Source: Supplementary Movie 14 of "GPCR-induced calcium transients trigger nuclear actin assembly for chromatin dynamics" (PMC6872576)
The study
The authors image living mouse NIH3T3 fibroblasts with fluorescent actin probes and test how signals from outside the cell, and calcium, relate to actin in the nucleus, and whether the formin INF2 (an actin regulator) has a part in this.

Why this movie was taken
It is the add-back condition of a set with control-siRNA and INF2-siRNA movies. Cells stably express nAC-GFP (gray), a nucleus-targeted anti-actin nanobody. They were transfected with AC-mCherry-NES (red), a cytoplasmic actin probe; an AlexaFluor 647-labelled siRNA against the INF2 3'-UTR; and BFP-INF2-CAAX. The BFP (green) and siRNA (magenta) colours are not evident in the two frames checked. The stimulus is the calcium ionophore A23187 (750 nM in the methods), added at time zero in sister movies. Left panel: gray alone; right: gray and red merged. The clock runs 00:00 to 02:35 (read as min:s), 32 frames, about 5 s apart. Scale bar probably 20 µm, as in sister movies.

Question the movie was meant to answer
In cells given INF2 siRNA plus BFP-INF2-CAAX, does the actin signal in nucleus or cytoplasm change after ionophore, and if so when and where?

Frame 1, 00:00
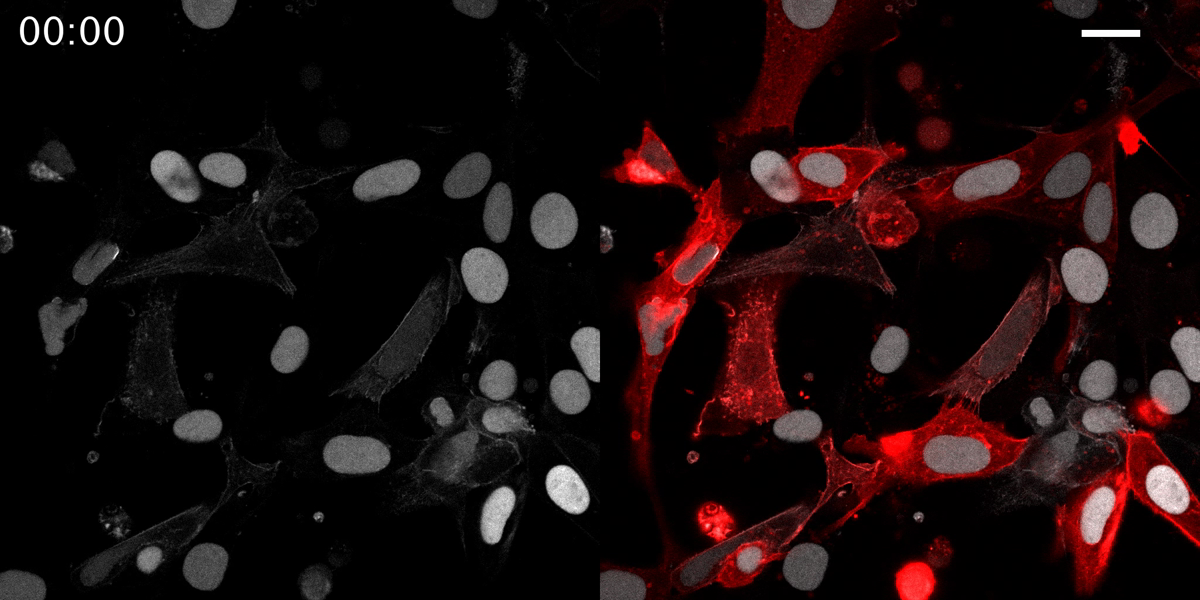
These are mouse fibroblasts, which crawl and pull using cytoplasmic actin filaments while keeping a smaller, mostly unassembled actin pool in the nucleus. Formins such as INF2 nucleate and elongate filaments. In other work, raised calcium drives a brief burst of INF2-dependent actin assembly around the ER and nucleus, and calcium signals can also trigger short-lived filaments inside the nucleus. The ionophore A23187 raises cytosolic calcium without a receptor. Because the siRNA targets the INF2 3'-UTR, the added INF2-CAAX, the ER-anchored isoform, should escape knockdown, so this movie asks whether it restores a response.

At time zero the cells look unstimulated. In most nuclei nAC-GFP is smooth, as expected if the probe is free or bound to unassembled actin, with no filament network resolved. One elongated cell already has a bright nAC-GFP streak along one nuclear edge, and a neighbour's nucleus is lobed; both precede any visible response. AC-mCherry-NES is expressed unevenly, filling some cells and marking edges, puncta and a faint nuclear rim in others. A few cells show nAC-GFP on cytoplasmic fibres and edges, probably because the probe is poorly retained in their nuclei. Rescued cells cannot be identified, since neither BFP nor siRNA signal is evident.

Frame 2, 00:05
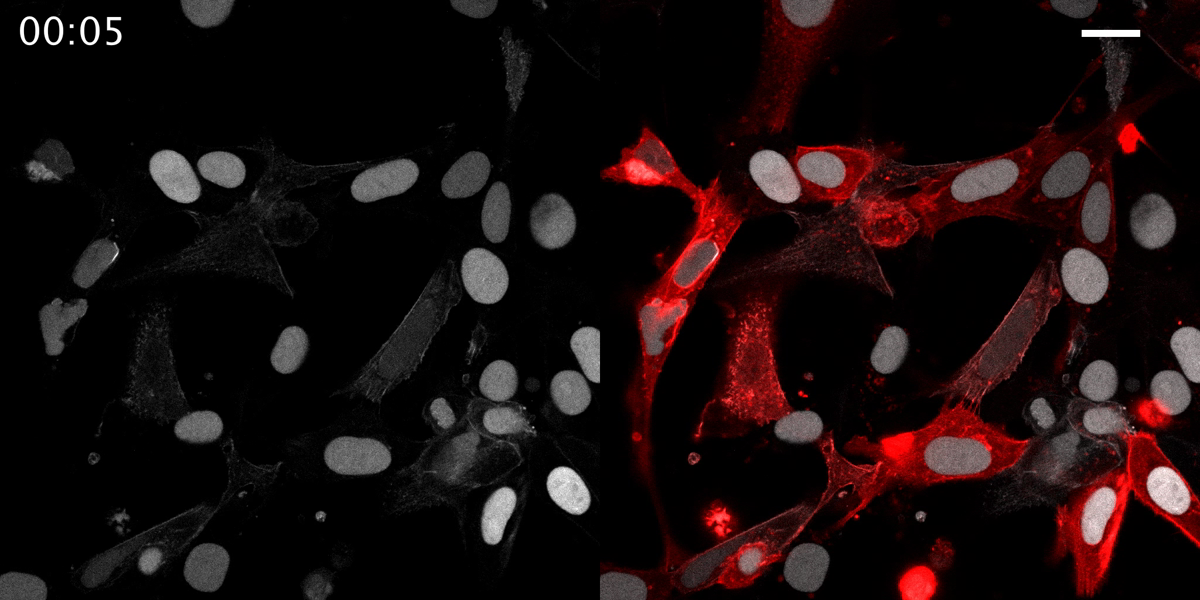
Neither actin pool has clearly responded in these first five seconds. Calcium may already be entering through the ionophore, but INF2-driven actin assembly in other cells typically builds over tens of seconds. Inside the nuclei, nAC-GFP stays diffuse and no new filaments appear. The bright streak at one nuclear edge of the elongated cell persists, so it is a stable, pre-existing structure rather than a calcium response. That cell's perinuclear AC-mCherry-NES rim was also there at the start and has not clearly strengthened.

The triangular fibroblast now shows a finer actin mesh where long stress fibres were visible. One nucleus loses a dark patch while another becomes uneven, and other cell edges and processes come into or leave view at the same moment. Such changes across unrelated cells most likely reflect a small focus shift, perhaps from drug addition, so they should not be read as stress-fibre disassembly or nuclear actin redistribution.

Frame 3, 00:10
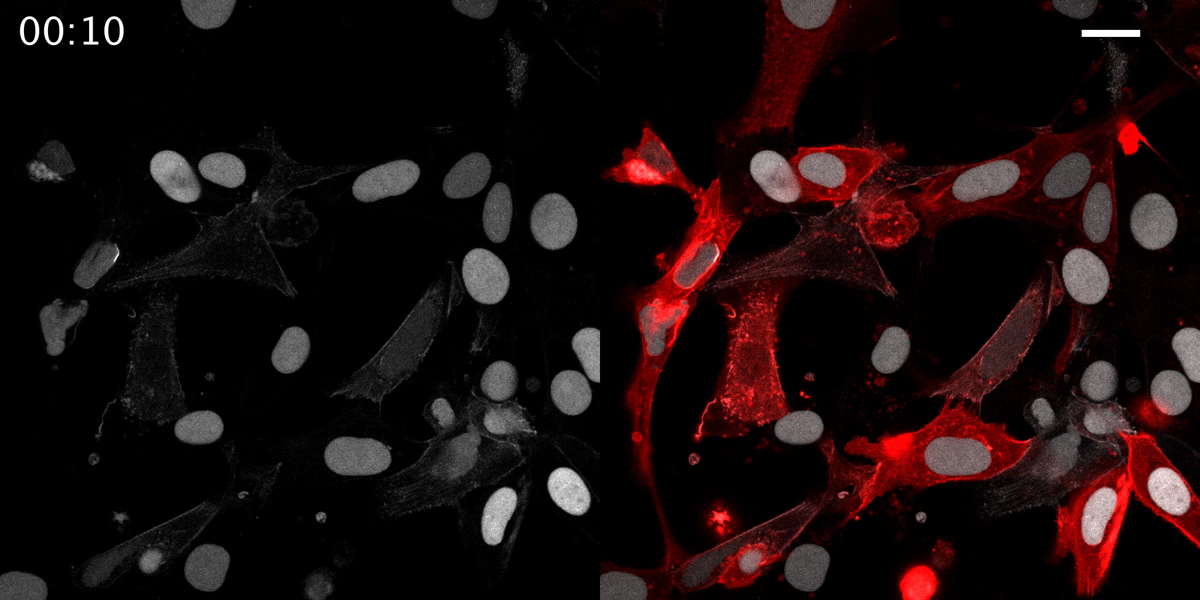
The cells still show no clear calcium-driven actin response ten seconds in. Long stress fibres are visible again in the triangular fibroblast, and a dark patch returns in one nucleus of the upper pair. Fibres could hardly disassemble and rebuild identically in ten seconds, so this supports the earlier reading that the focus moved and has now shifted back. At 00:05 the plane had probably dipped toward the substrate, because nuclei were cut near their margins while adhesion-like spikes of the spindle-shaped cell were sharper. It now again passes through the nuclei.

The same return explains why the groove in the elongated cell's nucleus reappears as it was at 00:00, and probably the stronger AC-mCherry-NES signal within the cleft of its lobed neighbour. Both look like folds of the nuclear envelope holding cytoplasm, rather than filaments forming inside the nucleus. The bright nAC-GFP streak persists at the same nuclear edge.

Elsewhere nAC-GFP stays diffuse in the nuclei, and the perinuclear AC-mCherry-NES rim has not clearly strengthened. If INF2-CAAX is being activated by calcium, its filaments have not yet accumulated enough to be seen.

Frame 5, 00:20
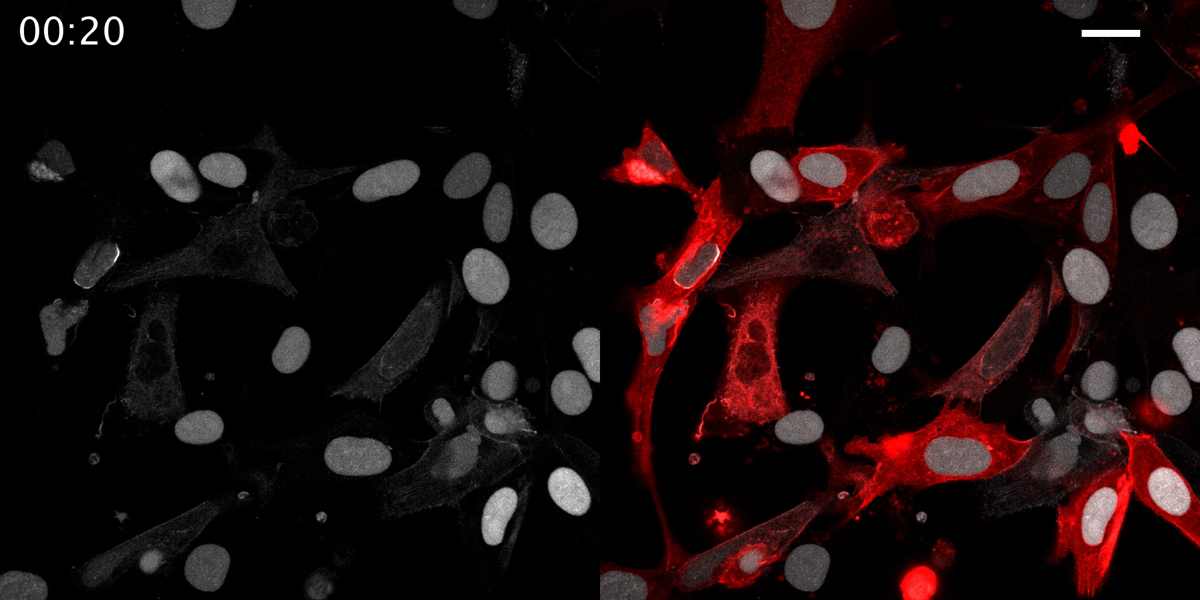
The cells begin a calcium-type actin response between 00:15 and 00:20, in the cytoplasm and in the first nuclei. In the broad fibroblast, AC-mCherry-NES strengthens over two steps into a mesh around two dark, probe-excluding compartments, the larger probably its nucleus, while its edge puncta become less distinct. The spindle-shaped cell loses its bright cortical edge as a faint nAC-GFP rim forms at one end of its nucleus. In other cells calcium-activated INF2 assembles filaments on the ER while cortical actin falls (PMC5140269), which fits early INF2-CAAX activity. A slow focal drift may contribute, since debris near the substrate fades, but unresponsive nuclei keep their outlines and the triangular cell keeps its tail fibres, so focus alone is unlikely.

Inside nuclei, the clearest change is in a partly imaged one beside the lobed cell's long tail, the tail-side nucleus, where smooth nAC-GFP becomes patchy within 5 s. The large oval nucleus turns slightly grainy. The elongated cell's existing streak brightens and a second rim appears at the opposite end of its nucleus, as the interior dims. This suggests the probe is moving from the diffuse nuclear pool onto filaments at the nuclear edge. The later-named bright nucleus of the lower cluster and most others remain smooth.

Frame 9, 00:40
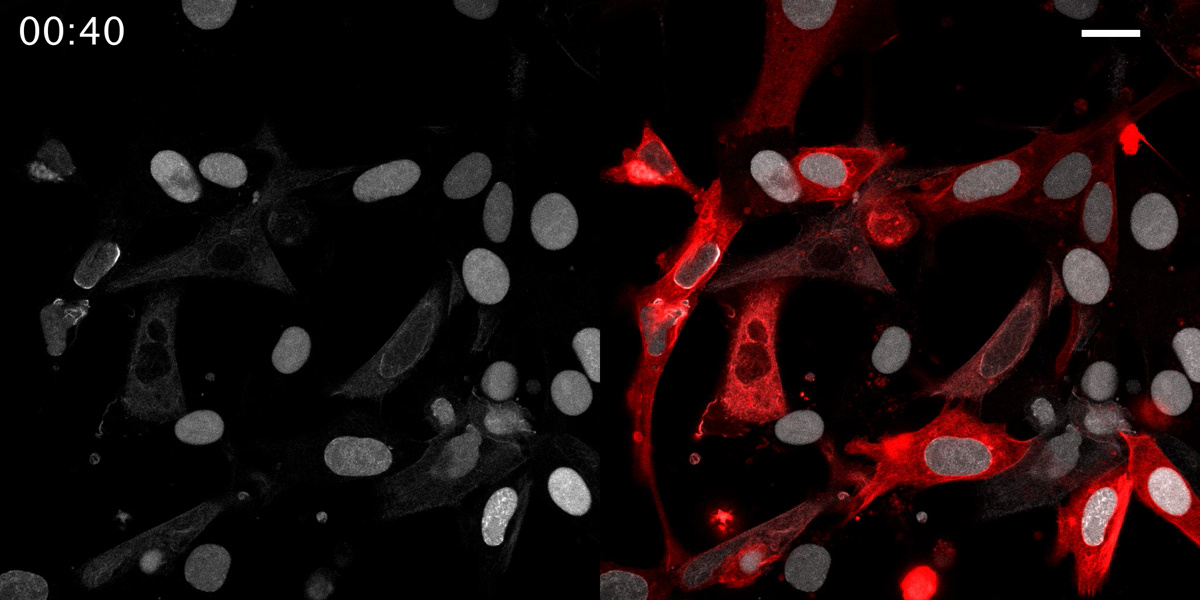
Several nuclei now assemble actin strongly, while the cytoplasmic response continues. In one AC-mCherry-NES-expressing cell of the lower cluster, smooth nAC-GFP becomes speckled by 00:25, then breaks into bright clumps and short rods with a brighter margin through 00:40. The large oval nucleus of another expressing cell fills with a fine mesh of short filaments, and the tail-side nucleus forms a coarser network. In the lobed neighbour, thick filament bundles appear in one lobe from about 00:25 while the body of the nucleus dims. Diffuse signal falls by about a fifth to a quarter in the tail-side and elongated nuclei too. Filaments gaining probe as the soluble pool loses it argues for assembly rather than focus, and smooth neighbouring nuclei keep their sharp outlines.

The elongated cell's streak has brightened, a rim spans the opposite nuclear end, and fine lines now cross its dimmer interior. The spindle-shaped cell's rim also sharpens as its nuclear interior dims, so both rims are probably on the nuclear side of the envelope, where INF2 has been found in these fibroblasts (PMC11549082). The broad fibroblast keeps its cytoplasmic mesh.

Most of the strongest responders express AC-mCherry-NES, but a nucleus without detectable AC-mCherry-NES also becomes faintly speckled, and two bright expressing cells stay smooth. Probe expression therefore does not identify rescued cells.

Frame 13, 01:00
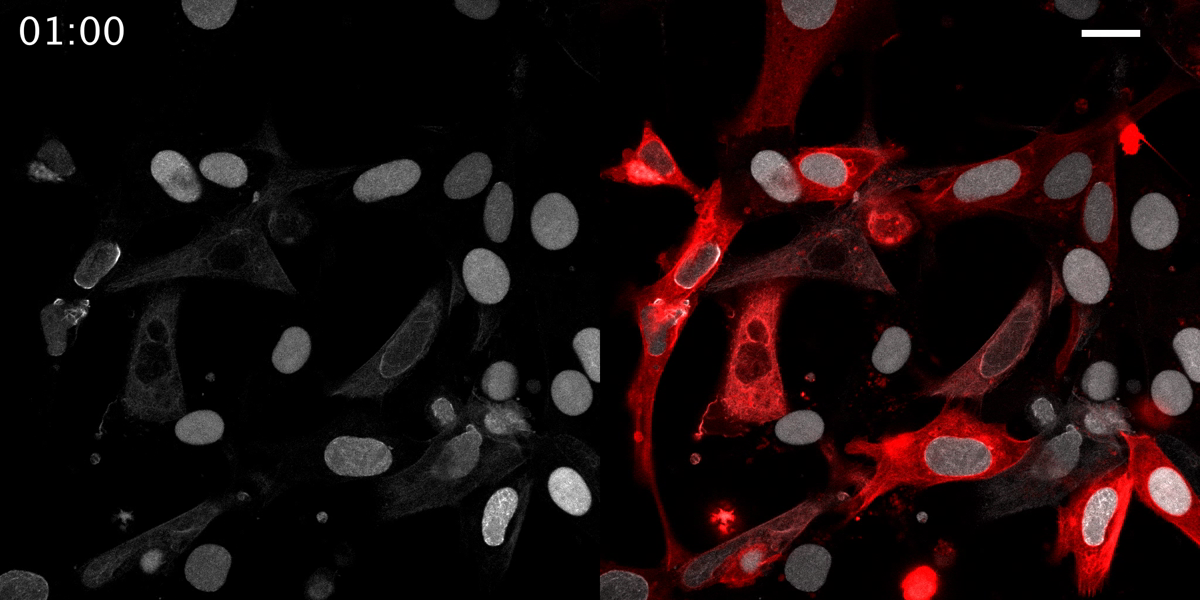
The nuclear actin response reaches its peak, with assembly and disassembly now close to balance. In the strongest responder the bright nAC-GFP clumps and rods are most abundant at about 00:50 to 00:55 and only slightly fewer at 01:00, so any reversal is just beginning. The large oval nucleus holds its mesh of short filaments and gains a slightly brighter margin.

In the tail-side nucleus the network is being drawn toward the edge, with a brighter margin and curved filaments beneath it, while diffuse signal is about a third below its starting level. The lobed neighbour keeps bundling filaments in one lobe as its body continues to dim. Such depletion suggests that a sizeable share of the nuclear probe, and probably of the actin it follows, is now in filaments.

The spindle-shaped cell's nuclear rim is at its strongest so far, and a thin straight filament now crosses its nucleus. The elongated cell keeps both end rims. A small lower-cluster nucleus with a protrusion brightens along that protrusion, so new sites are still joining.

In the cytoplasm the broad fibroblast keeps its dense AC-mCherry-NES mesh, while the ring around its smaller compartment strengthens slightly. Sustained INF2-CAAX activity could maintain this actin, although that activity is not visible here. Several other nuclei still show no response.

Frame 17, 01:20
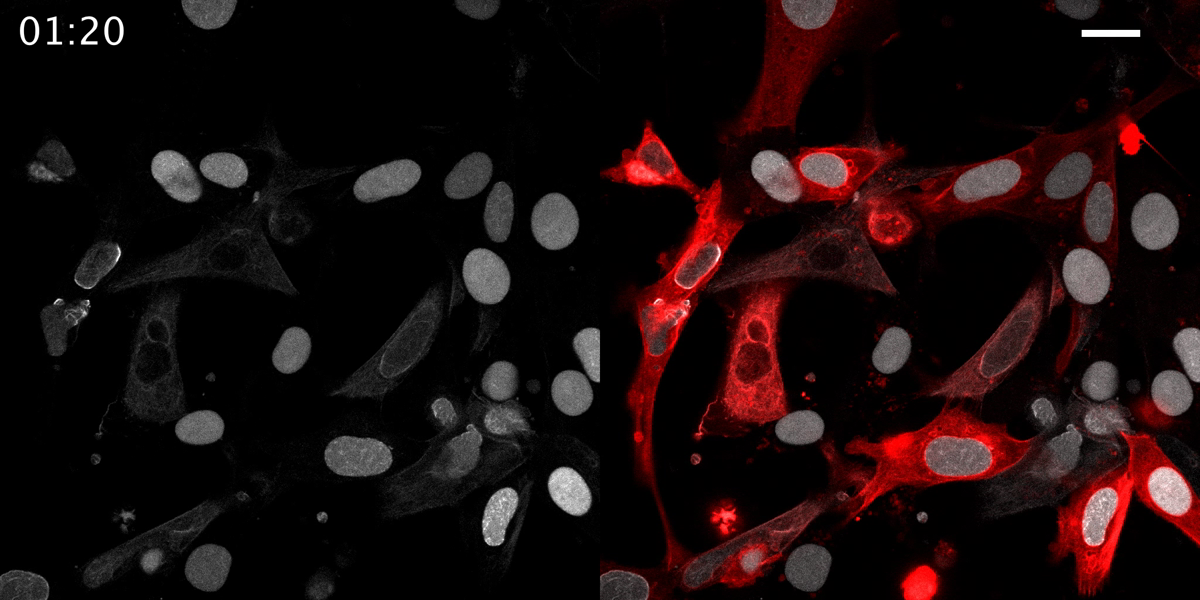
The nuclear response is just past its peak, although most of its filaments are still present. In the strongest responder, bright nAC-GFP rods and puncta cover about a third less of the nucleus than at their peak, while some remain along the margin. The large oval nucleus keeps its mesh and slightly brighter margin. Disassembly is therefore probably starting to exceed assembly in the former and staying near balance in the latter.

In the tail-side nucleus, interior patches give way to a continuous bright margin with a few long curved filaments. This may be filaments gathering at the envelope, or those at the envelope outlasting the rest. The lobed neighbour's bundles brighten further and its body stays depleted. The spindle-shaped cell keeps its rim and crossing filament, and the elongated cell keeps both end rims and its fine interior lines.

The broad fibroblast keeps its AC-mCherry-NES mesh, and nAC-GFP continues to gather slowly around its smaller compartment. In the lower cluster, the nucleus with the protrusion keeps its bright edge. Other nuclei remain smooth, which could mean less INF2 or less calcium, since neither is reported here.

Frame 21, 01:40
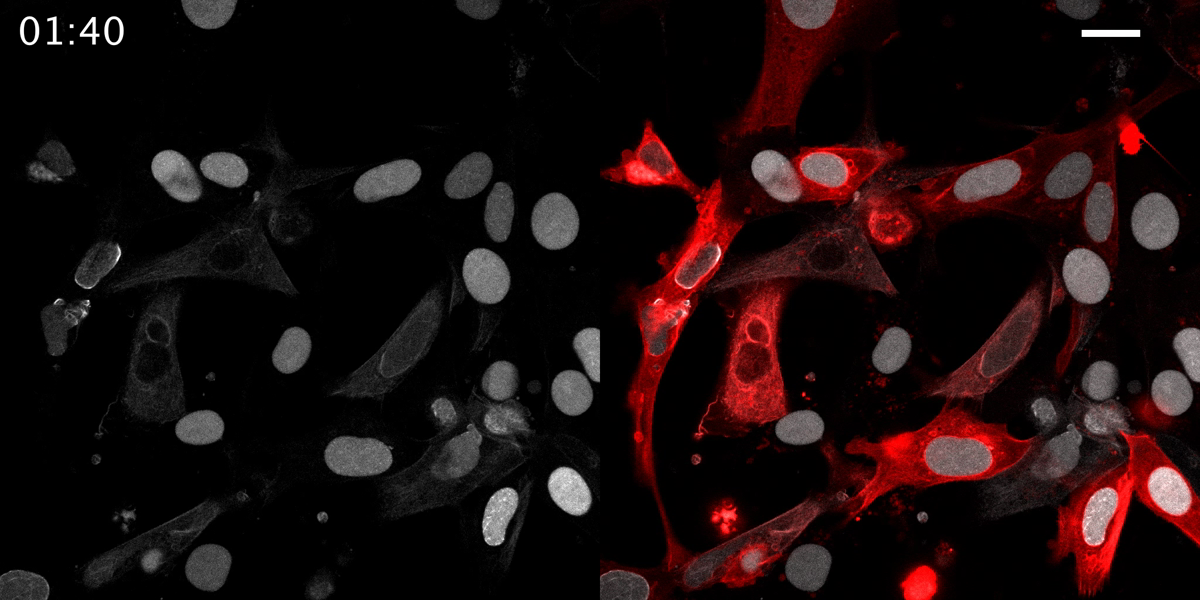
Nuclear actin is coming apart in both of the clearest expressing responders. In the large oval nucleus nAC-GFP evens out: the mesh fades from about 01:25 and bright filaments are nearly gone by 01:40, as the overall signal of the nuclear interior rises again. In the strongest responder, rods and puncta thin out over the same interval to about a quarter of their peak coverage, with the survivors mainly along one side and the margin. Recovery of the diffuse pool as filaments vanish is what depolymerisation should produce, and is hard to explain by focus.

Other nuclei are slower. The tail-side nucleus still has a bright margin and curved filaments, though its interior begins to refill. The lobed neighbour keeps its filament bundles and depleted body. In the spindle-shaped cell the rim still shows, but the interior has brightened to its starting level, so the contrast between them has fallen. The elongated cell's end rims hold.

In the cytoplasm of the broad fibroblast the mesh is steady, while nAC-GFP around its smaller compartment becomes clearly brighter. This actin is being added as nuclear filaments are lost, so the two sites are probably under different local control.

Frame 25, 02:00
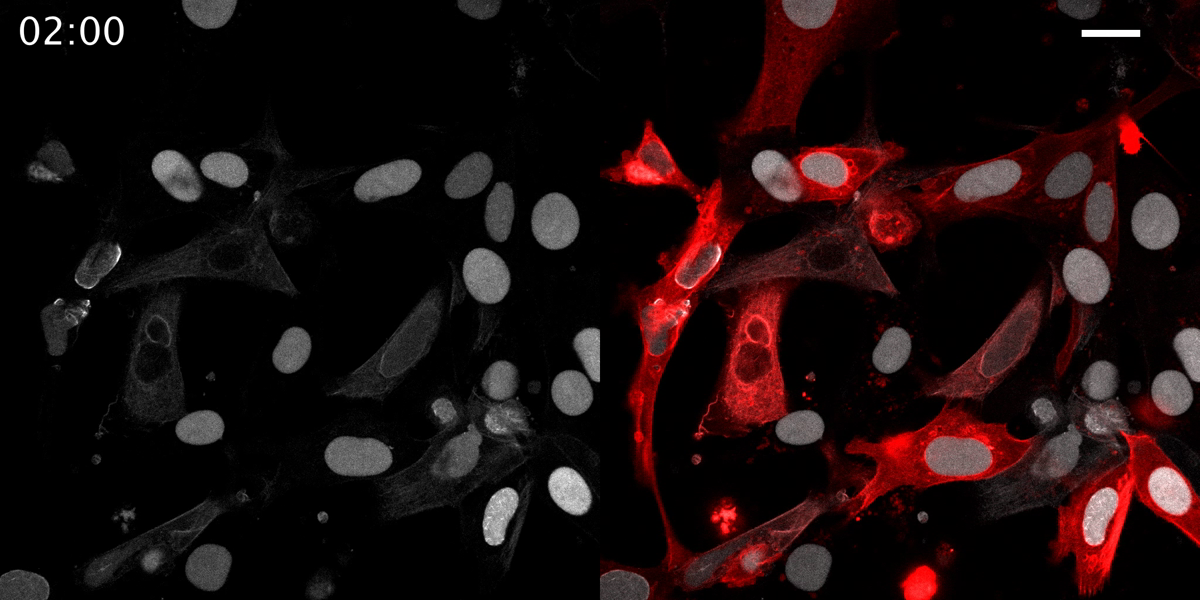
Most nuclear assemblies are disappearing, though each nucleus keeps its own timing. In the large oval nucleus nAC-GFP is uniform again and has regained roughly its starting intensity. In the strongest responder only a few short rods and marginal spots remain, with the rest of the nucleus smoothing out. The tail-side nucleus loses most of its internal filaments and much of its bright margin as its interior refills. These parallel recoveries favour filament disassembly and return of actin to the diffuse pool. In other NIH3T3 experiments, calcium-triggered nuclear filaments likewise disassemble within 2 to 4 min (PMC11549082).

The spindle-shaped cell's rim and crossing filament fade into a brighter interior. The lobed neighbour is the exception: its bundles persist and its body remains dim. The elongated cell keeps both end rims, with no clear thinning at the end opposite the original streak, and its interior recovers only partly. Its fine crossing lines were not visible at the start, so some are probably filaments, although the groove was already there.

The broad fibroblast's AC-mCherry-NES mesh persists, and the ring around its smaller compartment strengthens further. Several nuclei have remained smooth throughout.

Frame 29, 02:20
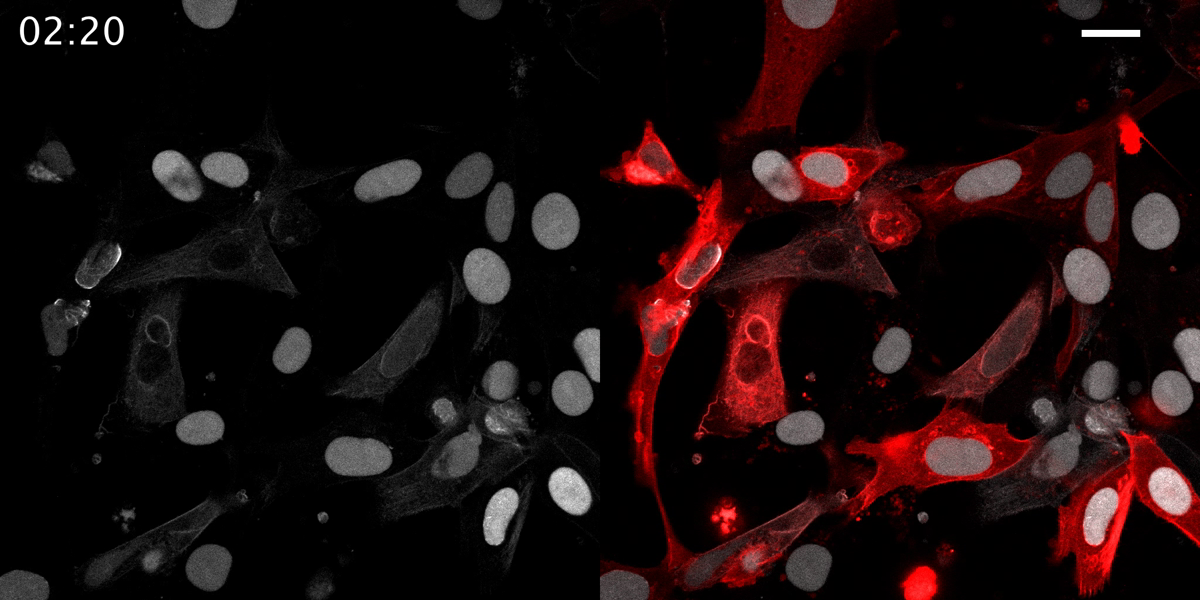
The nuclear actin response is nearly over in the strongest responder: its last marginal spots fade and by 02:20 the nucleus is almost smooth, except for one short rod near one side. That rod stays in roughly the same place, so it is probably a more stable or better-anchored filament. The tail-side nucleus has lost its network and almost all its bright margin, and its interior is close to its starting brightness. The oval nucleus stays uniform.

The spindle-shaped cell's rim is now weak against its refilled nucleus and the crossing filament has gone, so this rim too belongs to the reversing response. The lobed neighbour still holds its bundles, beside a body that has only begun to recover. The elongated cell keeps its brightened streak and the rim at the opposite end, with internal fine lines. Filaments in these two irregular nuclei are probably turning over more slowly or being renewed for longer.

The broad fibroblast keeps its AC-mCherry-NES mesh, slightly below its earlier strength, while the ring around its smaller compartment is stronger again than at 02:00. Cytoplasmic actin there is being redistributed toward that compartment rather than simply persisting.

